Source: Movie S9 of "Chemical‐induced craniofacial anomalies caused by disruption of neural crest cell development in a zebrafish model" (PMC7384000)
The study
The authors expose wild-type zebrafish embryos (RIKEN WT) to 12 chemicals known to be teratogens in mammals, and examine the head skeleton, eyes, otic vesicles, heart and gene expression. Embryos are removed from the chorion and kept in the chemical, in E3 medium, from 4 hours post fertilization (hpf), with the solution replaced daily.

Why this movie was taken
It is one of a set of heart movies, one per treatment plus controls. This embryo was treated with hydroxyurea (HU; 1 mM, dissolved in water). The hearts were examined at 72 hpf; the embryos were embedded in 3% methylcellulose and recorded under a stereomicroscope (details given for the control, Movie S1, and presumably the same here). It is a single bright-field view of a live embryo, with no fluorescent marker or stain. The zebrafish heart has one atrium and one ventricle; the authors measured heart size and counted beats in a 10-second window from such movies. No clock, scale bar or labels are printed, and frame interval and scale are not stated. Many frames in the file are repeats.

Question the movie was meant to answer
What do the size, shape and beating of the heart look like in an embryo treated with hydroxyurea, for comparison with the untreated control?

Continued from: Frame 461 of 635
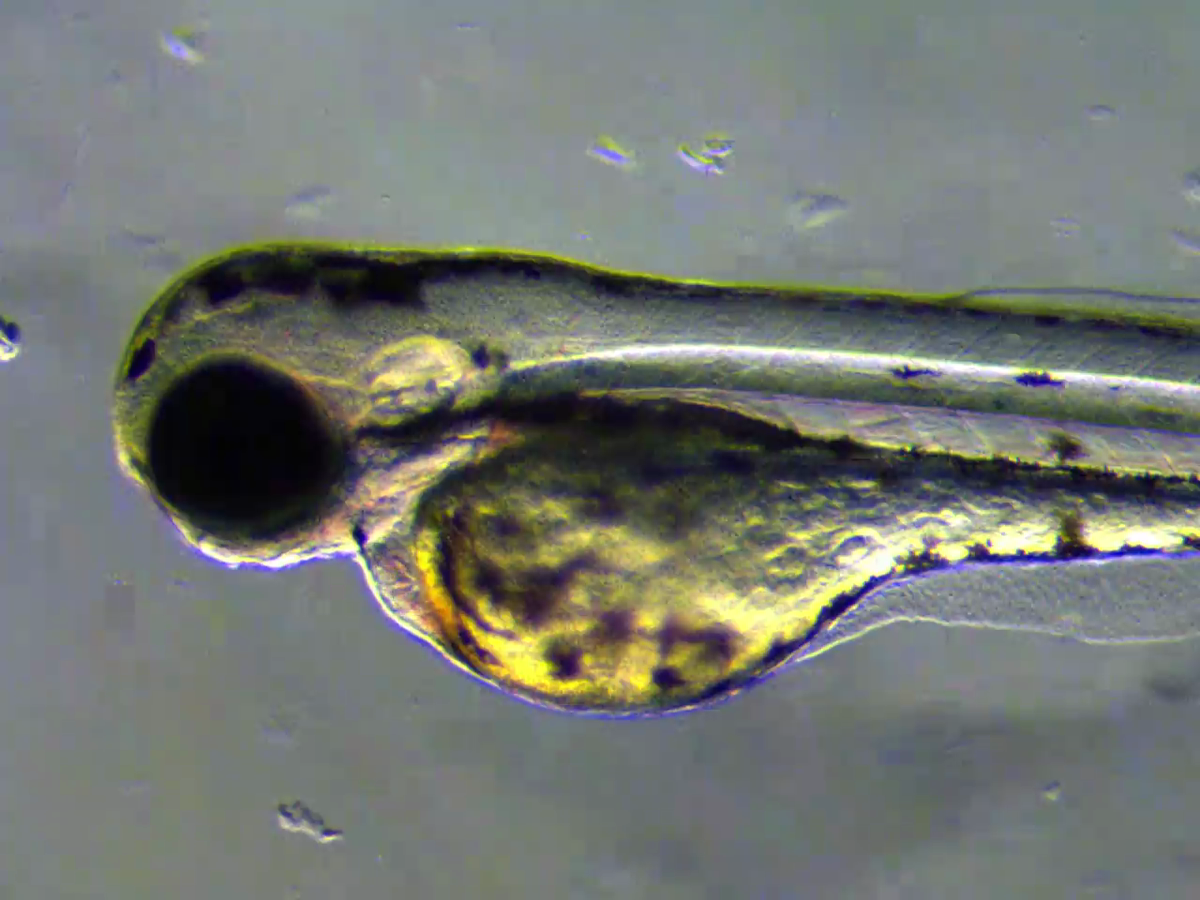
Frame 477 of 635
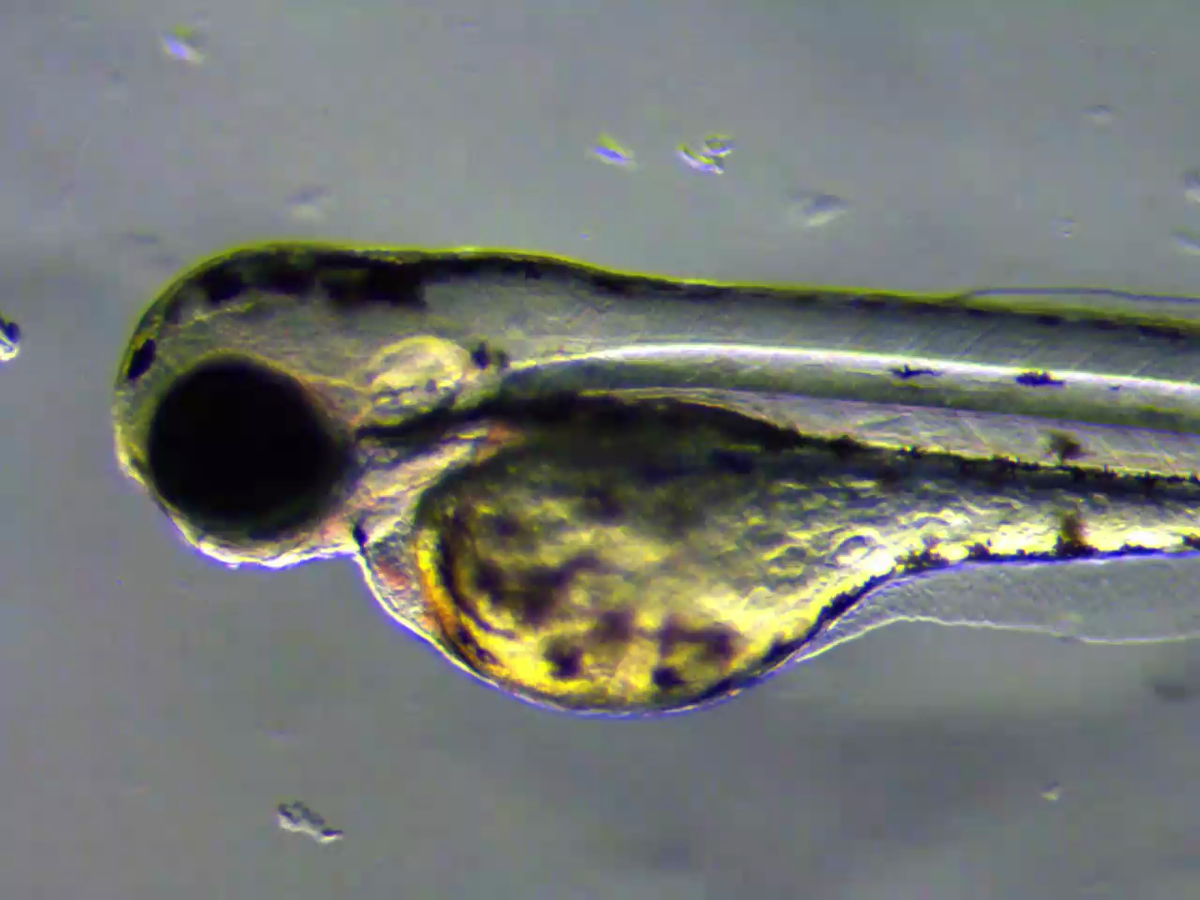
The ventricle finishes emptying, then refills, and now holds a broad pool of blood. Its lumen passes through a pale state with wall-like lines, gains a compact tinted centre in the middle of the heart that strengthens, and ends with a wider, softer tint, with no pale stage in between. Contraction should shrink the lumen, so the final spread fits erythrocytes still entering through the atrioventricular canal while the relaxing myocardium gives way. The compact centre is therefore part of filling rather than the squeeze before ejection.

The presumed atrium at the belly end is tinted while the compact centre builds and clears as the broad pool appears, as expected if the atrium has just given up its blood. The pericardial outline holds, so this hydroxyurea-treated ventricle is still relaxing and refilling between contractions without visible fluid build-up.

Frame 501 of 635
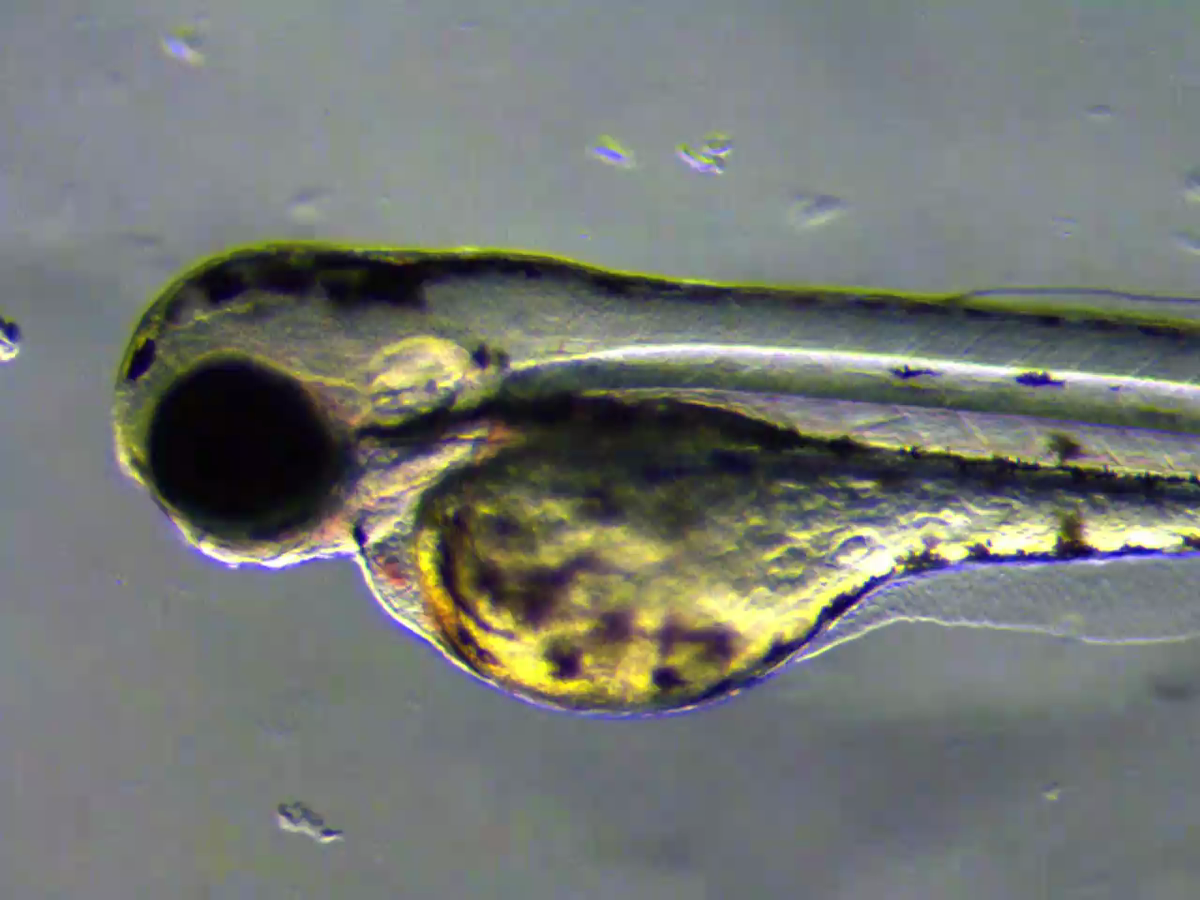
The ventricle finishes filling, ejects and refills. Its tint first extends further toward the head, then thins to a pale state crossed by wall-like lines, as expected if the myocardium closes and sends erythrocytes into the outflow tract. A compact centre then returns in the middle of the heart, strengthens, and by now is spreading as a dense pool into the widening ventricle.

No compact stage comes between the broad tint and the pale one, and the new centre builds directly from the pale state. As in the last cycle, erythrocytes enter as a concentrated pool, rather than being squeezed into one before ejection. In other zebrafish embryos of this age, the atrioventricular canal is a constriction with developing valve tissue (PMC3962429), which would narrow the inflow in this way.

The belly end of the heart is tinted while the ventricle is pale and has cleared sharply now, so the atrium has just emptied. With the pericardium still unswollen, this hydroxyurea-treated heart continues to eject and refill.

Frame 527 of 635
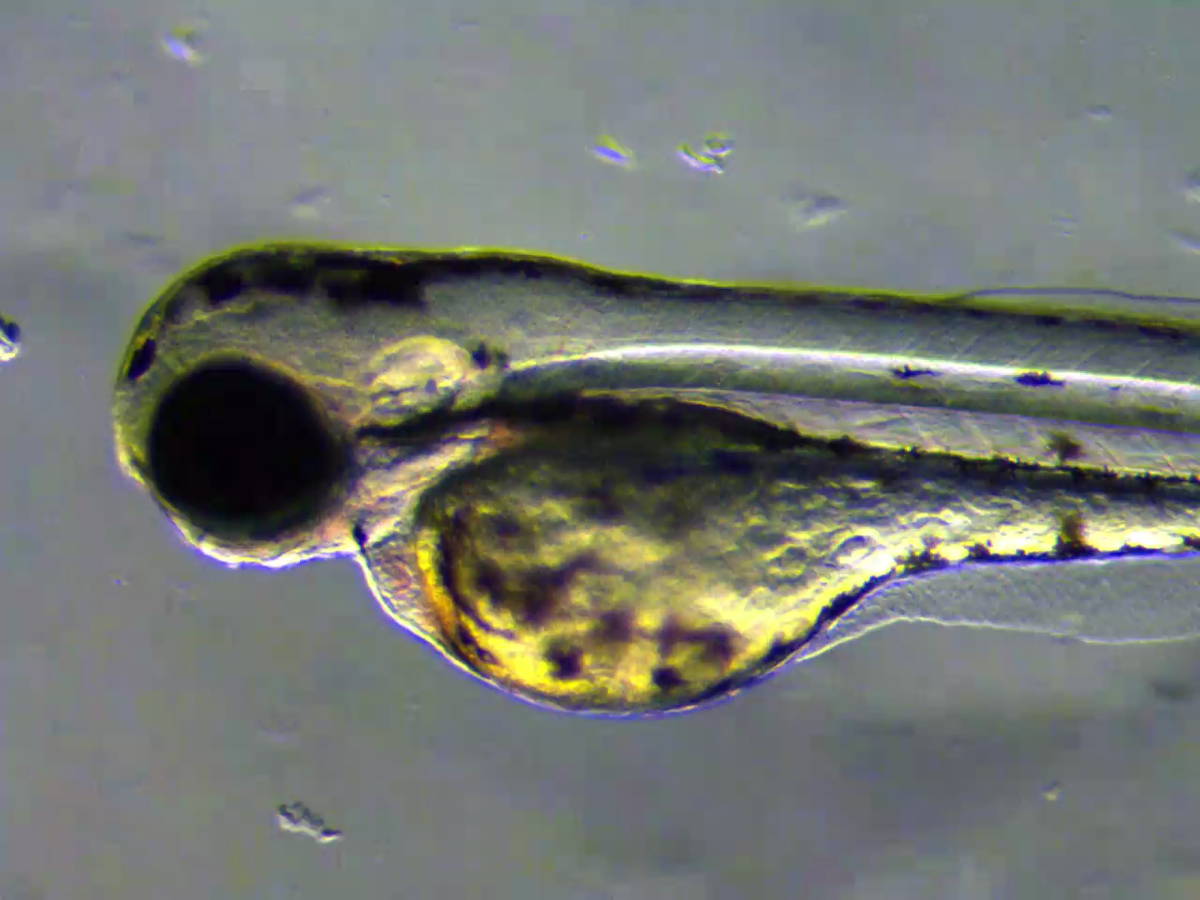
The ventricle completes another cycle, filling, emptying and filling again, and by now its blood has become more dispersed. From the dense pool of the last note, the lumen fills broadly, thins, and pales until wall-like lines show. A compact centre then rebuilds in the middle of the heart and gives way to the diffuse, fainter tint seen now.

The order of compact, diffuse and then pale is the same as in earlier beats, which again favours erythrocytes entering as a concentrated pool and spreading as the myocardium relaxes. The present fading of the centre is the spreading, since the chamber next to the head is tinted and has not yet shown its folded wall.

The belly end of the heart is tinted while the ventricle is pale and has cleared now that the ventricle is filling, so the chambers again hold blood in turn. The unswollen pericardium and recurring cycle show sustained pumping under hydroxyurea, but not normal stroke volume.

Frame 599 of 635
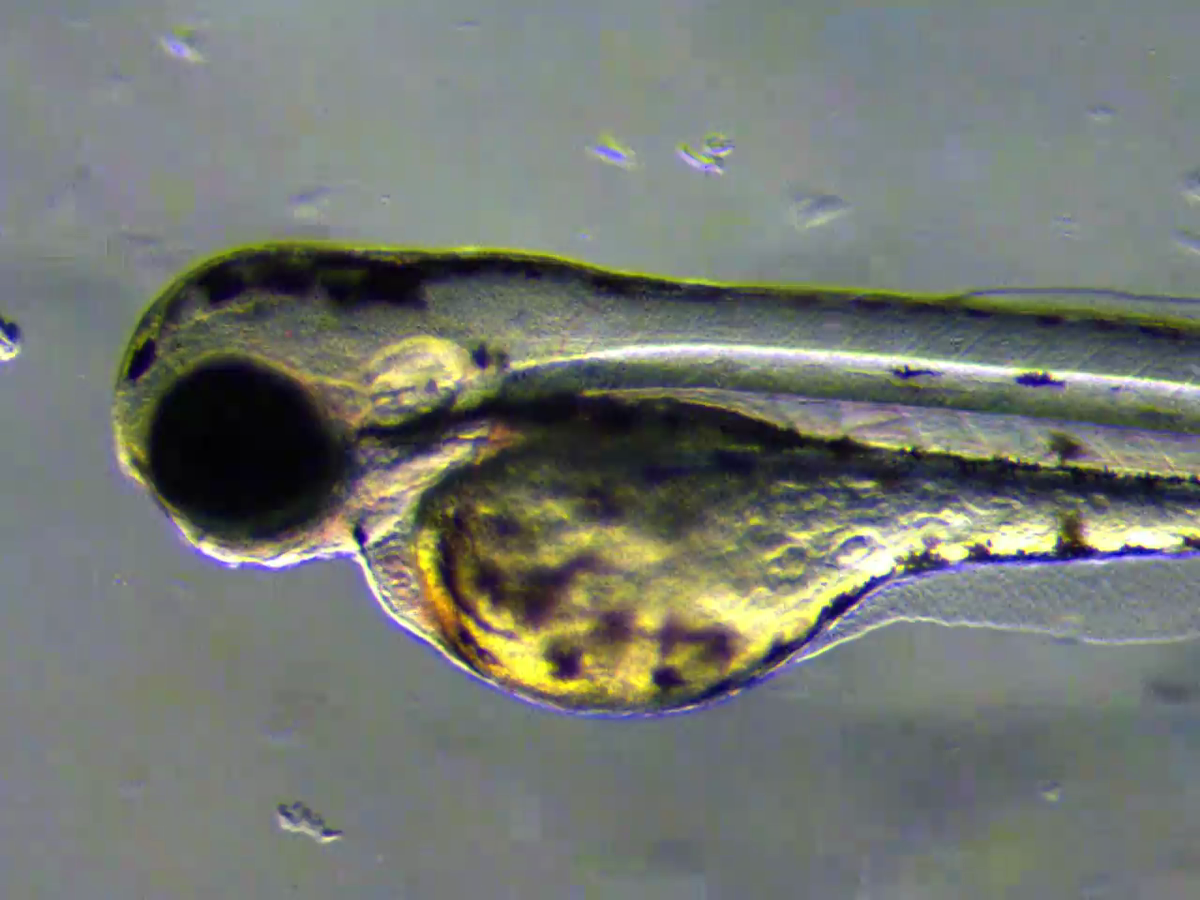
The ventricle ejects three times in this stretch and is filled again now, so rhythmic pumping continues under hydroxyurea. Each beat repeats the same order: the broad tint leaves and wall-like lines show, a compact centre returns in the middle of the heart, and this spreads into a broad tint within a clear rim of myocardium. The weak, spread-out tint now follows directly on a strong centre, while the wall is expanded, so it is dispersed blood in a relaxed ventricle rather than an emptied one.

The ejections are about 25 frames apart, and every beat in this stretch shows compact blood before dispersed blood. A constant direction like this fits one-way flow from atrium to ventricle through the atrioventricular canal.

The belly end of the heart gains blood while the ventricle is pale and loses it as the ventricle fills. The pericardium remains unswollen, so circulation shows no overt failure, though reduced output is still possible.

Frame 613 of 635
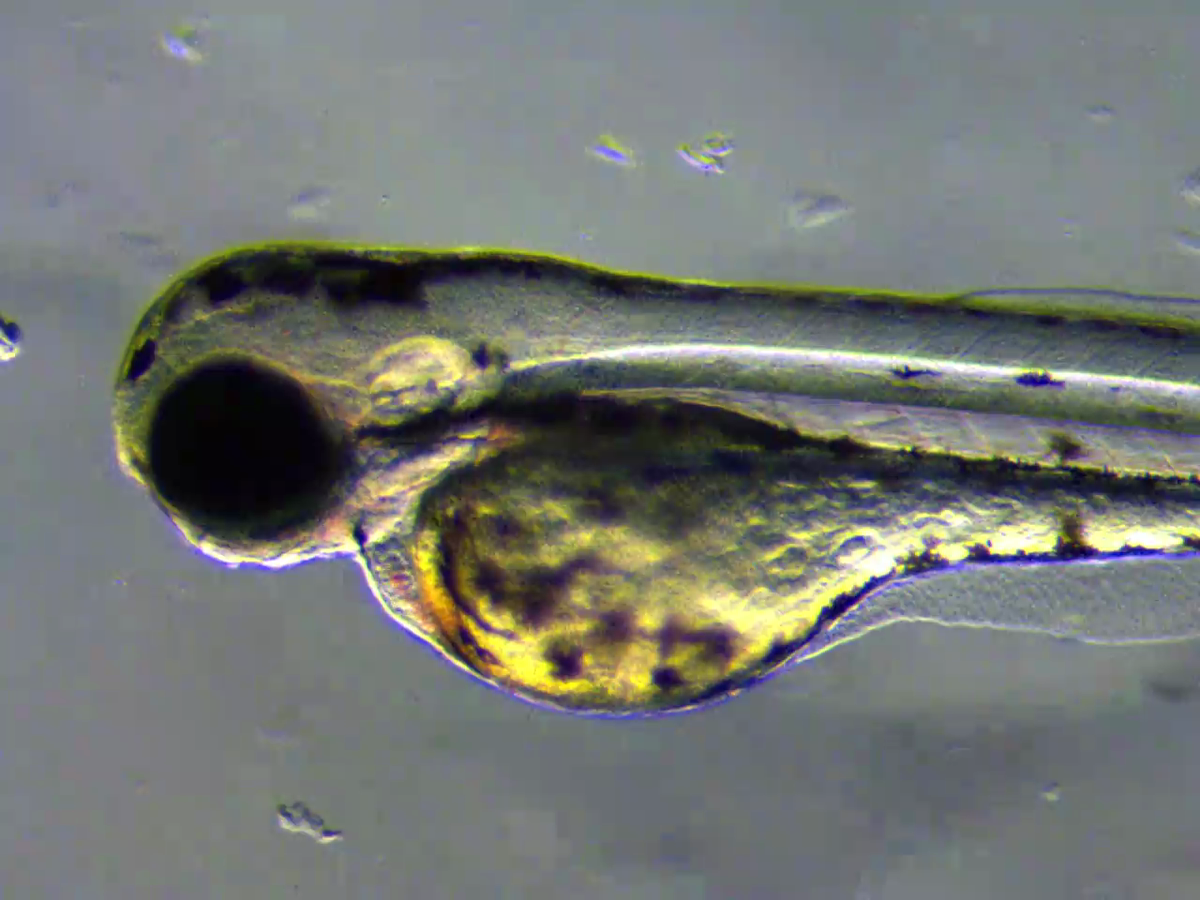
The ventricle ejects and the next filling begins. The dispersed tint of the last note extends toward the head end of the chamber, then leaves within a few frames, and the lines of folded myocardium show. A small, distinct centre now appears in the middle of the heart, probably erythrocytes entering through the atrioventricular canal. The pale stage between the two shows that this centre is new inflow rather than the old blood crowded together by a contracting wall.

The presumed atrium at the belly end gains blood as the ventricle empties and is well tinted now, ready to deliver it. The eye, otic vesicle and pericardial outline hold still, so the change lies within the heart. This hydroxyurea-treated heart keeps cycling without visible oedema, but its stroke volume cannot be judged from this stretch.

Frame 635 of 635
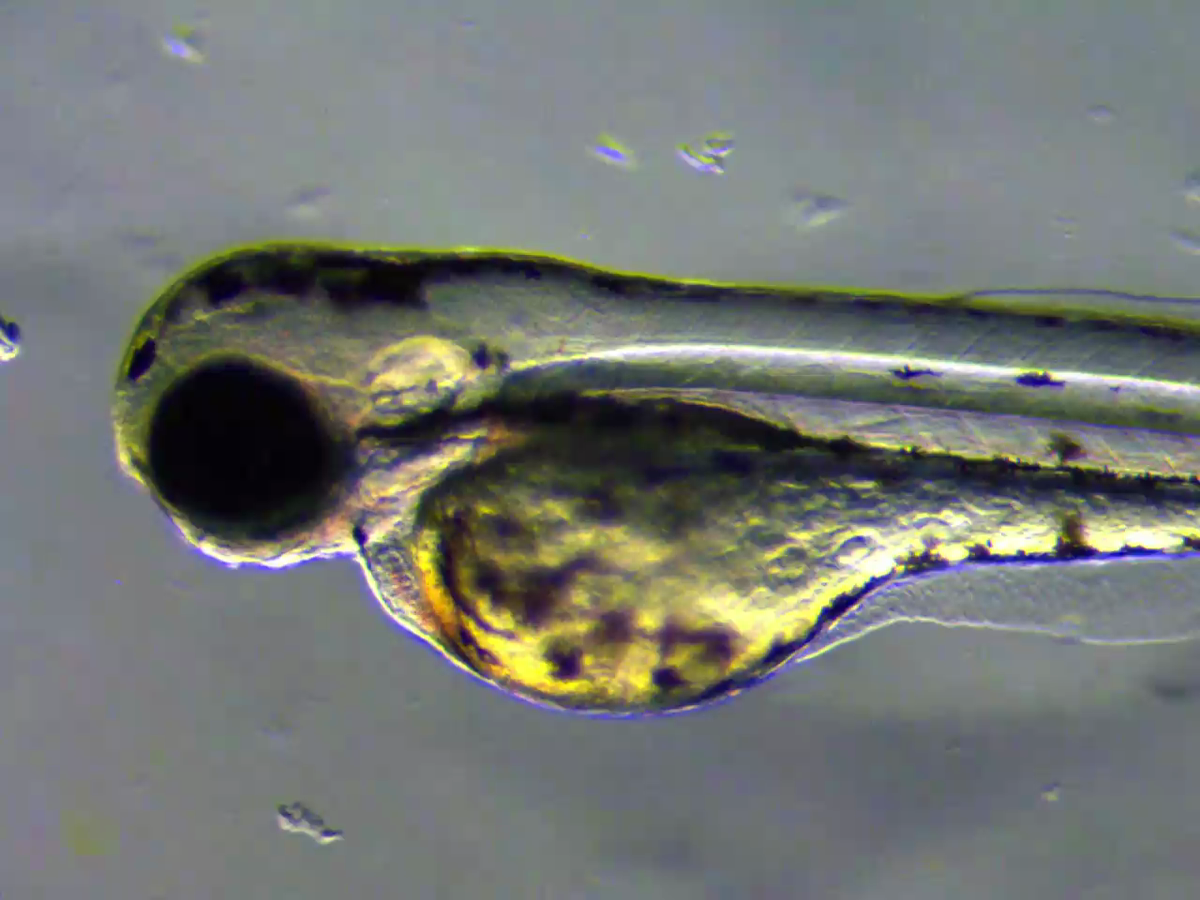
The ventricle completes one last filling and emptying, ending the movie close to its contracted state. The small blood-filled centre of the last note strengthens and broadens, then disperses into a diffuse tint that spreads toward the head, and this clears until the wall-like lines of folded myocardium show again. The rise from that small centre supports reading it as erythrocytes entering the lumen, and the later clearing fits ejection through the outflow tract. The whole sequence takes about one beat, in the same order as before.

The belly end of the heart clears as the centre broadens and regains some tint as the ventricle pales, as expected when the atrium refills during ventricular contraction. The pericardium stays unswollen to the end. Cardiomyocytes in this hydroxyurea-treated embryo thus sustain rhythmic pumping, presumably because contraction does not need new DNA synthesis. The beat lasts about 24 frames throughout, against about 19 in the untreated control movie, so the heart is probably slower if both were recorded with the same frame interval.

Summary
In this embryo the heart works as a two-chambered pump in series. Haemoglobin in the erythrocytes is the natural marker, and it passes along the heart in the same order in every beat. Blood gathers at the belly end, in the presumed atrium. It then appears as a compact, dense centre in the middle of the heart, probably at the atrioventricular canal and ventricular inlet, while the belly end clears. It spreads broadly through the chamber next to the lower head, the presumed ventricle, and leaves at the head side, where tissue under the head then darkens slightly. The ventricle is pale with wall-like lines after ejection, for example at frames 251, 325 and 635, and receives a dense pool at frames 427, 477 and 501. Atrium and ventricle hold blood in alternation throughout.

One beat lasts about 24 frames (mean 23.7), with about 27 ejections in the movie. From frame 200 onward, ejections are 22 to 25 frames apart. Early in the file (about frames 9-25) one picture is repeated, so the apparent pause there is not a pause of the heart. The pericardial cavity stays narrow. The orange band on the yolk is mostly fixed colour and does not report the atrium.

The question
Beating: the hydroxyurea-treated heart beats regularly, fills and ejects in each beat, and each ventricular filling follows atrial emptying. Gross arrest, severe arrhythmia, conduction block and oedema are therefore unlikely in this embryo. Its beat lasts about 24 frames, against about 19 in the untreated control movie (Movie S1) and about 21 in the DMSO control (Movie S2). If the frame interval is the same in all three, this heart beats about 20% slower than the untreated control. The interval is not stated and each movie shows one embryo, so this is suggestive only.

Size: the area over which haemoglobin changes with each beat is roughly 60-85% of that in the two controls, if magnification is the same, and less with a stricter limit. A weaker tint would itself make the area look smaller. The eye is smaller too, about three quarters of the control area, so the heart may be small in proportion to the head.

Shape: the chambers lie almost in line, the atrium toward the belly and the ventricle toward the head. In the control the atrium lies behind and above the ventricle, against the front of the yolk, with the ventricle below and the outflow leading forward.

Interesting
1. The in-line chambers suggest that the heart has not finished moving and looping. In normal zebrafish the venous end starts in front of the arterial end, then the heart tube swings until the venous end lies behind, and looping is complete at about 55 hpf (PMC8354640). The short gap between eye and yolk could hold the heart in its earlier position. I am fairly sure of the order of the chambers, from the direction of blood flow, but not whether the cause is delay or a specific looping defect. Ventral imaging of myl7:GFP hearts at several ages, with stage-matched younger controls, would separate these.

2. The haemoglobin change per beat is only about 40% of that in either control. Hydroxyurea inhibits ribonucleotide reductase and stalls replication (PMC5134839), so fewer erythrocytes may have been made; a shallower chamber or less ejection would look the same. Erythrocytes clearly do circulate. Counting cells in gata1:DsRed embryos, with EdU labelling of progenitors, would test this.

3. The gill-arch region behind the eye is less than half as long as in the controls, relative to eye width, while trunk and notochord are straight. Dividing neural crest-derived progenitors may be more sensitive to replication stress than early-formed axial tissue, but general delay could look the same. The jaw does not project beyond the eye in the controls either, so it is no evidence of a defect. Alcian blue, and EdU or cell-death labelling in sox10 reporter embryos at matched stages, would help.

